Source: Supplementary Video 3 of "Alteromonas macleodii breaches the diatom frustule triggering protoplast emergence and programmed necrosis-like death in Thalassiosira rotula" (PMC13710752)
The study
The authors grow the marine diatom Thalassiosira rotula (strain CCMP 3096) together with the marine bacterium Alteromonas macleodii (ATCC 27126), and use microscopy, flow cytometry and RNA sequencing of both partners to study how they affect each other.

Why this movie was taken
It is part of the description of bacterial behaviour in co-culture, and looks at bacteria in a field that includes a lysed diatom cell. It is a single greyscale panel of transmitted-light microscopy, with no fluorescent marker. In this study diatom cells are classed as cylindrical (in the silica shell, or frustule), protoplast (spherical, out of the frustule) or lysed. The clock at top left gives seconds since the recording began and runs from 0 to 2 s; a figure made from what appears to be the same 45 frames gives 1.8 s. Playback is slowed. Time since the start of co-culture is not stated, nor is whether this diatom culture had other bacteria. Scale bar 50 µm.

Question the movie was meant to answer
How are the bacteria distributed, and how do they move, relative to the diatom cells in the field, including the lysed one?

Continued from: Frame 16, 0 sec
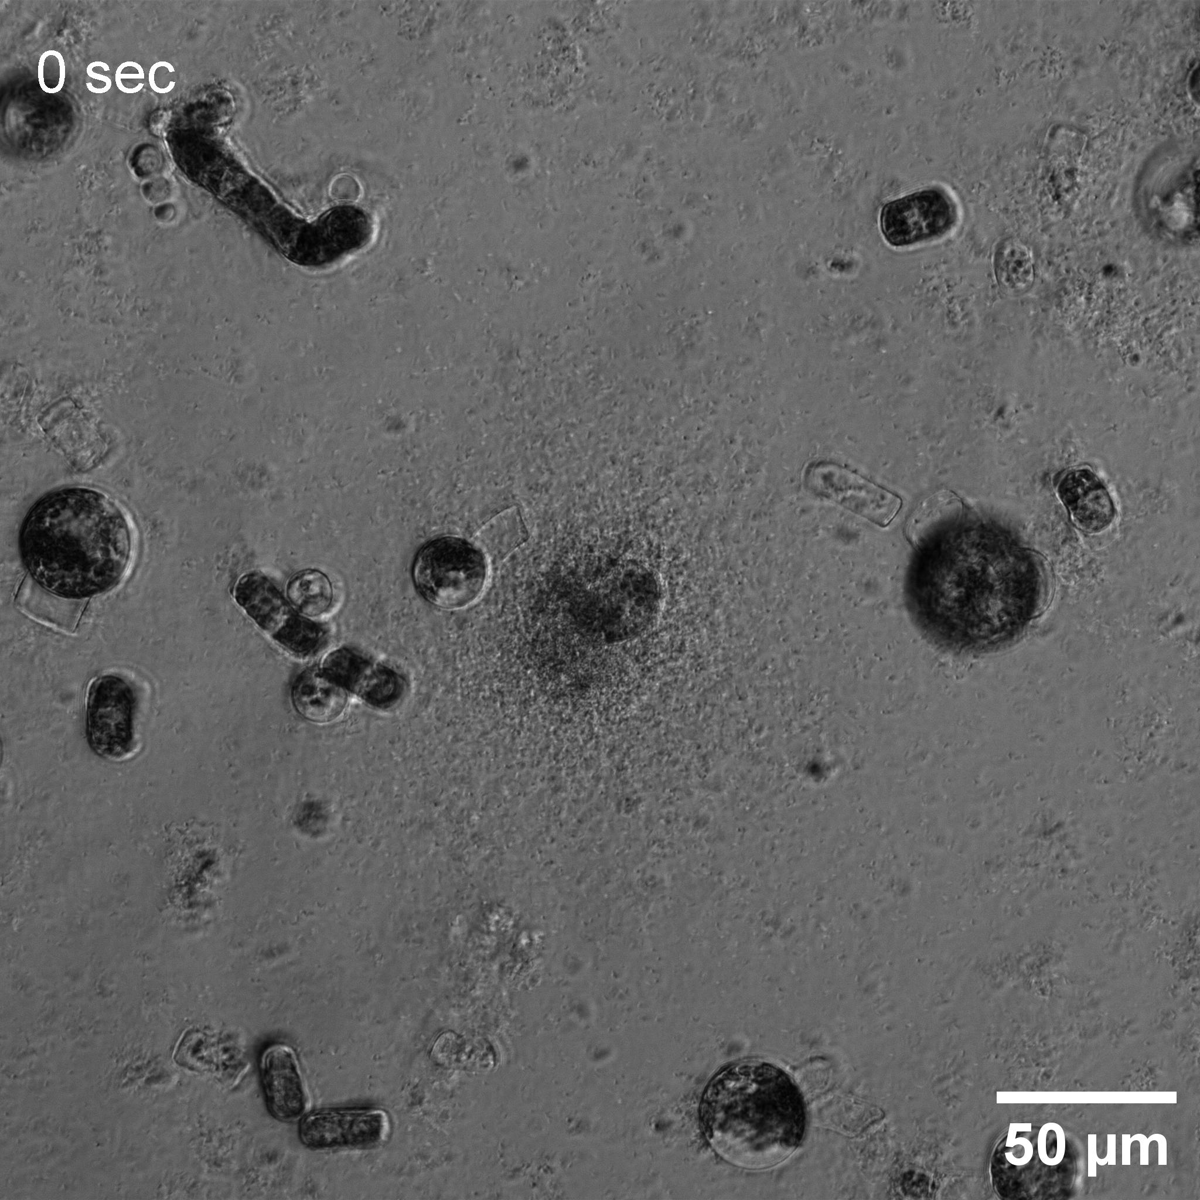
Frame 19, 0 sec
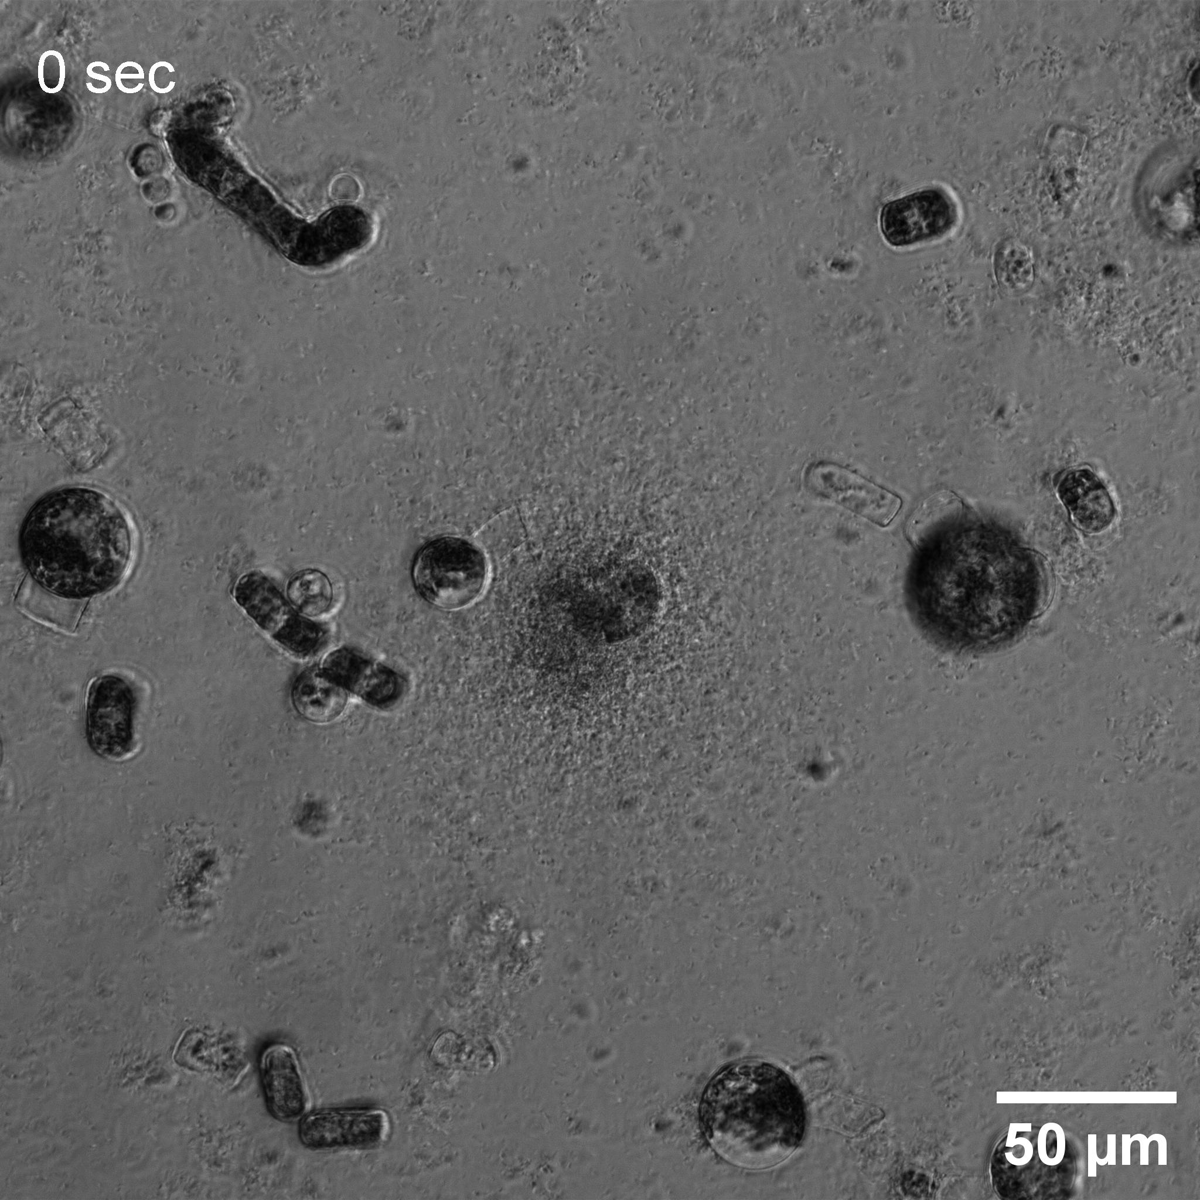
The bacteria are still swimming and exchanging places around the lysed diatom, with no net gathering or dispersal over roughly another 0.15 second. The halo's grain reshuffles while the remnant and the diatoms outside the crowd hold position. By the frame count, about 0.9 second has passed. A straight swimmer at 20 µm per second could now have covered nearly 20 µm, about a fifth of the halo's radius, so the steady crowd only begins to hint at a balance between arrivals and departures. Frequent turning would slow the spread of even undirected swimmers, so chemotactic retention remains unproven.

The emptied frustule beside the bordering protoplast, inside the crowd's fringe, keeps its whole outline, although bacteria passing over this thin, transparent shell break up the look of its lower edge. The protoplast itself stays round and pigmented, with no sign that it is lysing.

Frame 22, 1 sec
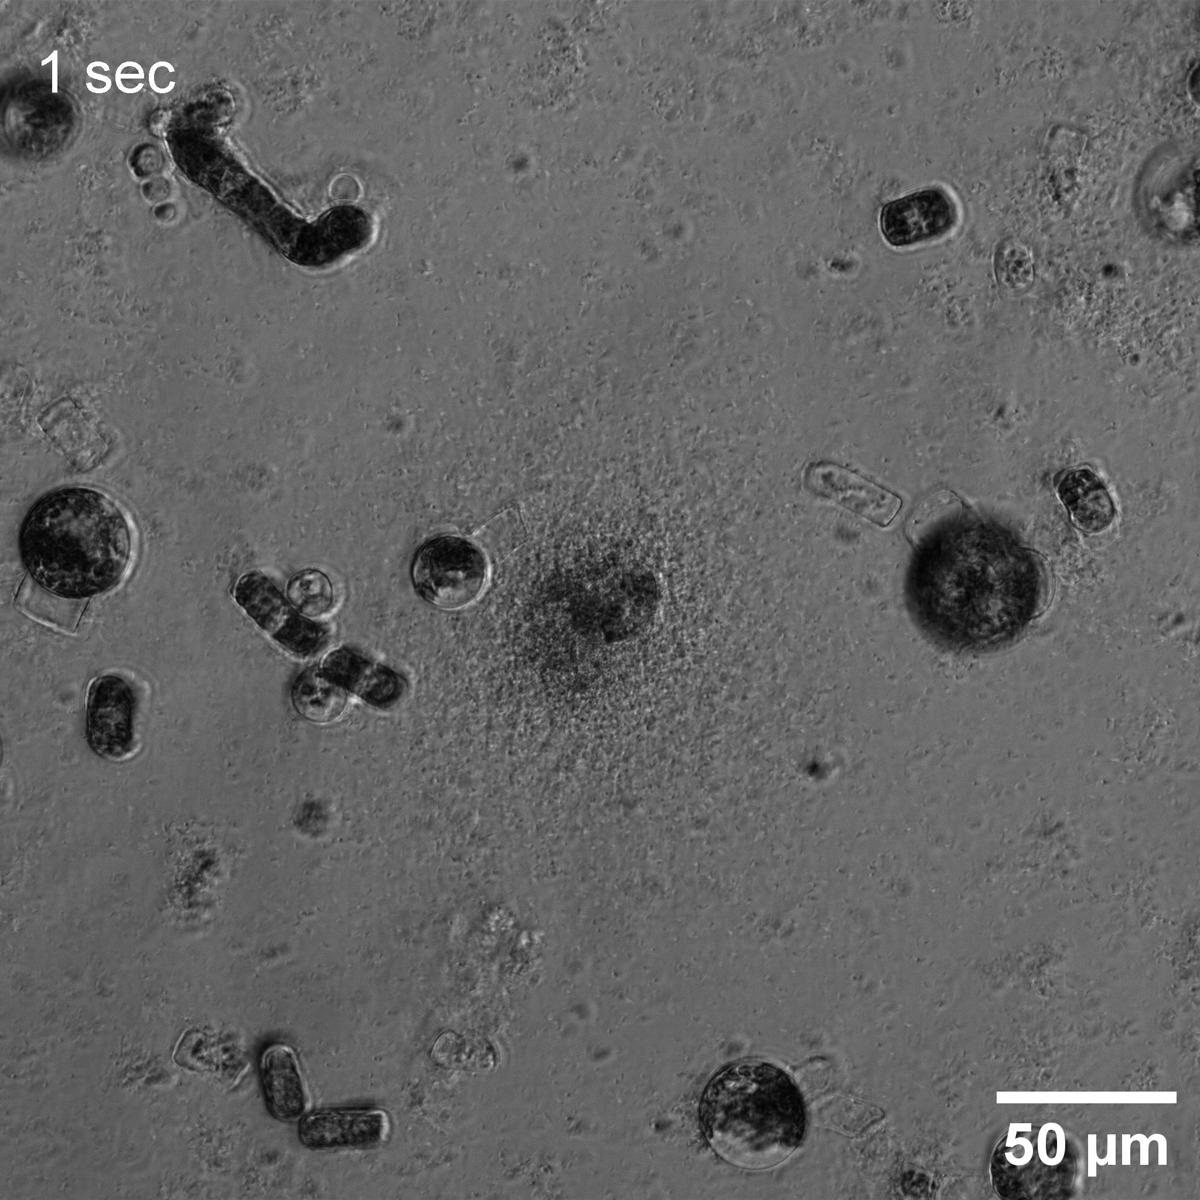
The bacteria continue to swim and exchange places around the lysed diatom, and the crowd still neither gathers nor disperses. The halo's grain reshuffles from frame to frame as the clock reaches 1 second, while the remnant and the diatoms outside the crowd stay put. The water farther out holds only sparse particles, so a crowd this dense must have been drawn from a much larger volume, or grown there, before recording began. In other work, an *Alteromonas* strain accumulated within 50 µm of a leaking diatom over about two minutes (PMC10653928). Lysis probably preceded this movie by at least many seconds.

It need not have been much earlier. In another recording of this study, with a frame every 20 minutes, a similar particle cloud surrounds a bursting protoplast in a single frame; it is absent 20 minutes before, and 20 minutes later only a compact dark remnant is left. A crowd like the present one may therefore last only minutes, with the remnant still supplying solutes.

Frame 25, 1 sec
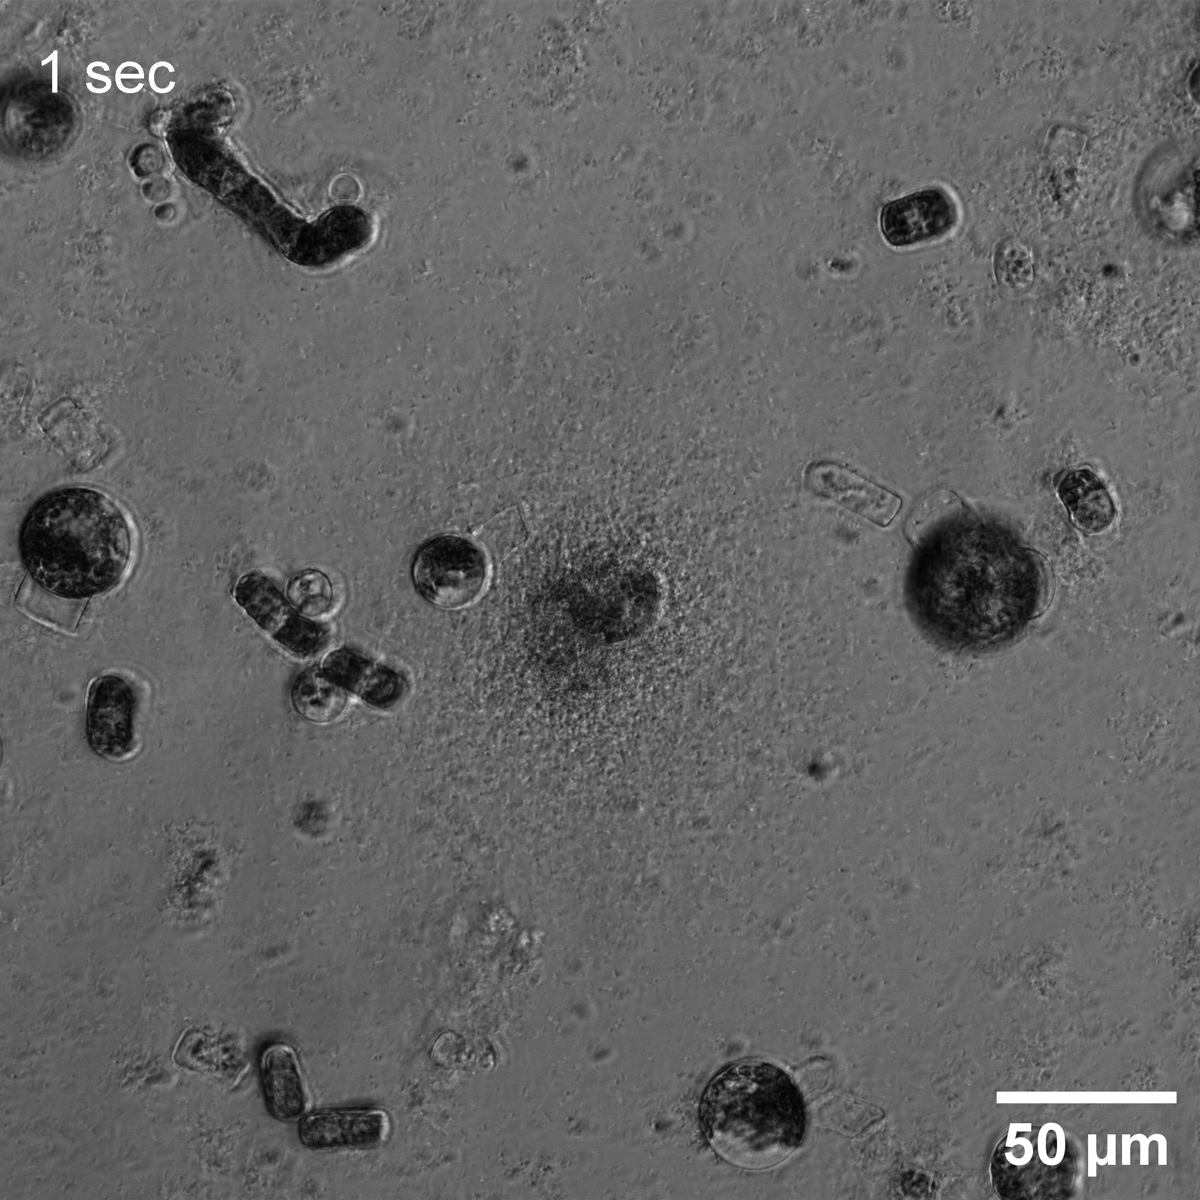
The bacteria keep swimming around the lysed diatom, and their crowd shows no net growth or loss over roughly another 0.15 second. The halo's grain reshuffles at every step, while its dense side still lies at the diatom's open edge. The remnant's rounded border and lighter interior show more clearly now, but its outline has not moved. Shifting bacterial cover explains this better than sudden loss of contents.

If the crowd is feeding, its members may also help sustain the supply. From other work, *Alteromonas* bacteria use secreted or surface-bound enzymes to cut algal polysaccharides into sugars small enough to take up. Marine *Alteromonas* isolates are also attracted more strongly to the algal polysaccharide laminarin than to its small sugars, and slowly diffusing polymers should give steeper, longer-lasting gradients (PMC10700628). Such a store could stay attractive after the small solutes have diffused away. Neither uptake nor digestion is visible here.

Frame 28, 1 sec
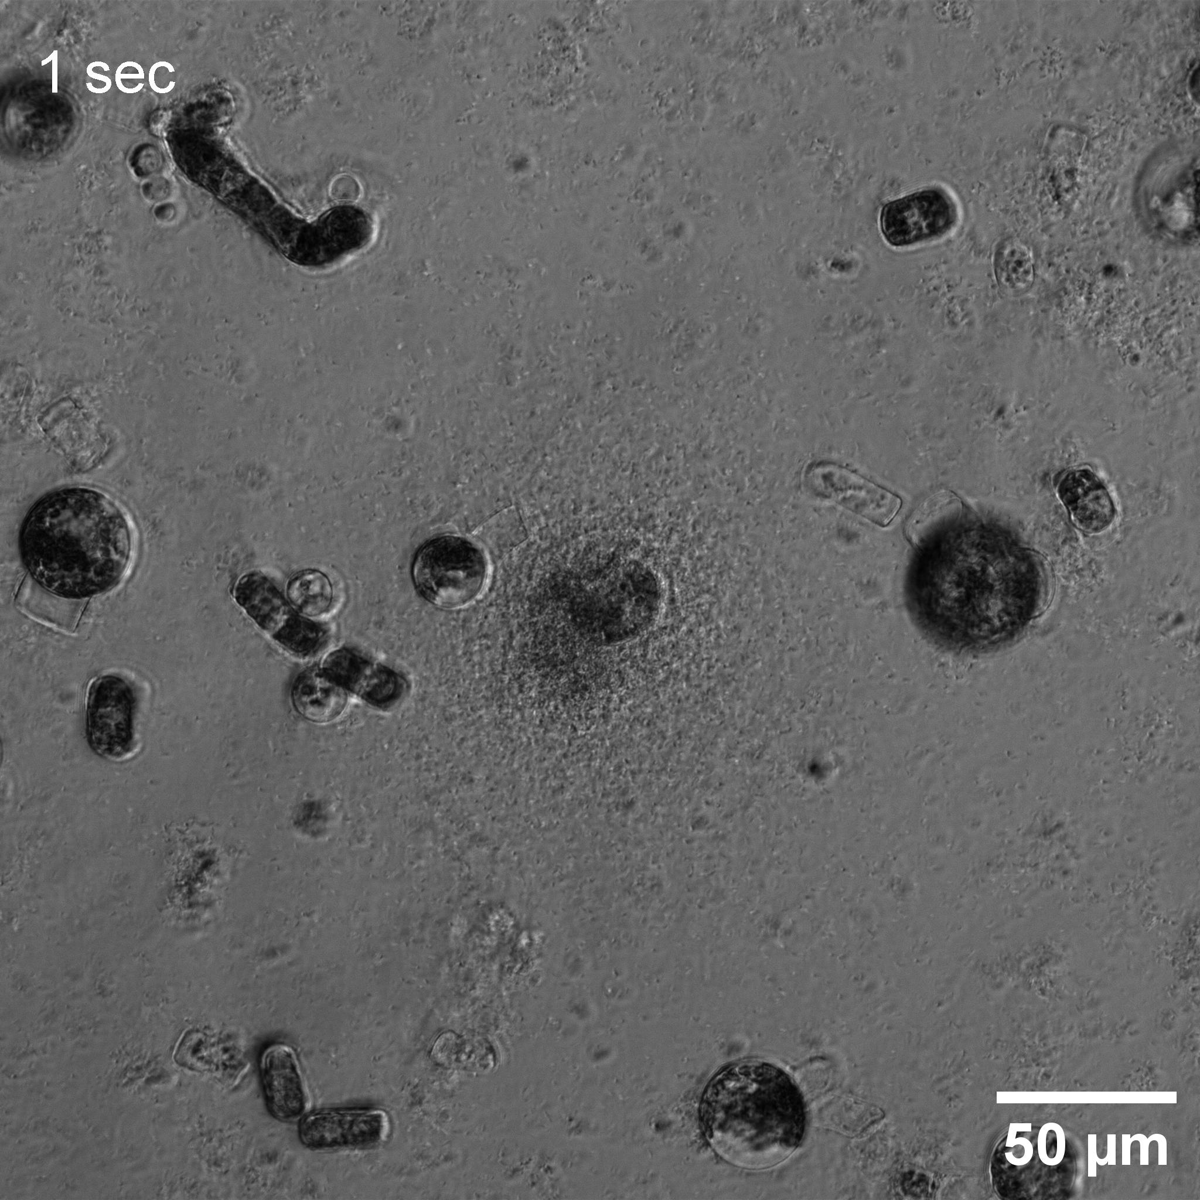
The bacteria are still swimming and exchanging places around the lysed diatom, and over roughly another 0.15 second the crowd neither grows nor spreads. The patch at the diatom's open side looks darker and more continuous at the end of the interval, but it has varied this much between moments before, so it probably reflects bacterial overlap rather than a new release of contents. The frustule beside the bordering protoplast keeps its outline under the passing bacteria.

Crowding can also arise without steering, if swimmers slow down or stop where food is rich. The grain turns over at least as fast near the remnant as farther out, so the crowd there has not come to rest, although modest slowing would go unnoticed. Chemotaxis, perhaps with some slowing, remains the likelier explanation, but only tracked paths inside the crowd could separate the two.

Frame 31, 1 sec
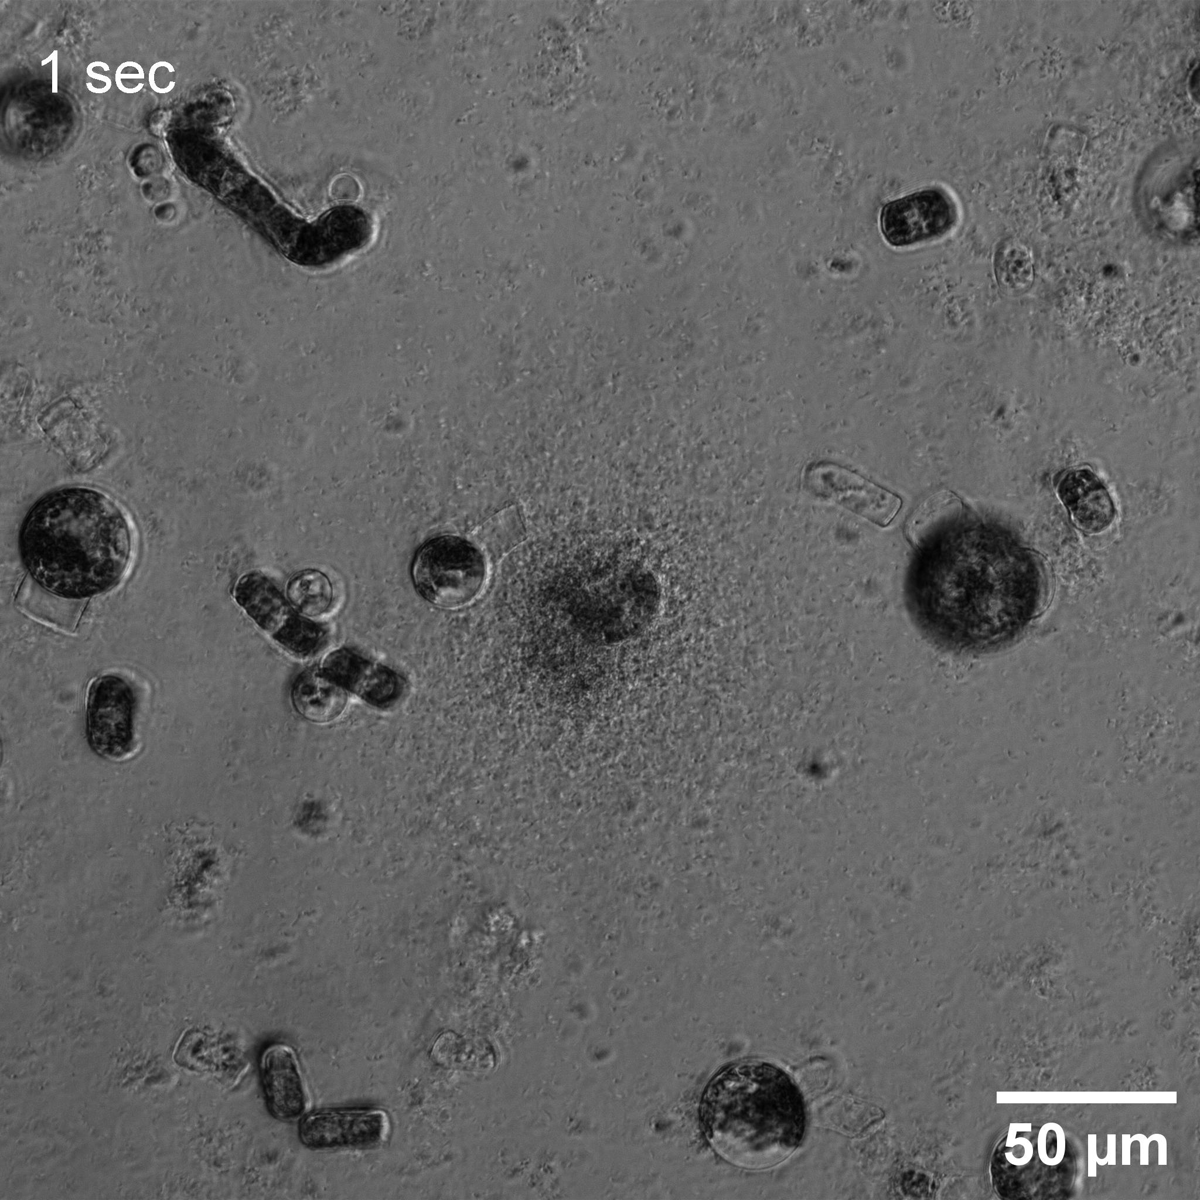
The bacteria are still swimming within a steady crowd around the lysed diatom, with no net gathering or dispersal over roughly another 0.15 second. The dark patch at the open side has broken up again into grain with lighter gaps, while the remnant's rounded edge holds. That reversal supports shifting bacterial overlap rather than a fresh release of contents. The bordering protoplast and its frustule shift together by another 0.2 µm or so.

By the frame count, about 1.5 seconds have passed, so a straight swimmer at 20 µm per second could have covered some 30 µm, close to the distance over which the halo falls to half its strength. Unsteered straight swimming should have loosened the crowd noticeably by now, yet its profile has stayed the same within a few per cent, which makes retention more likely. Many polar-flagellated marine bacteria reverse often, however, and such swimmers would spread only about 10 µm in this time even without steering. Slow blurring of the margin could still escape notice.

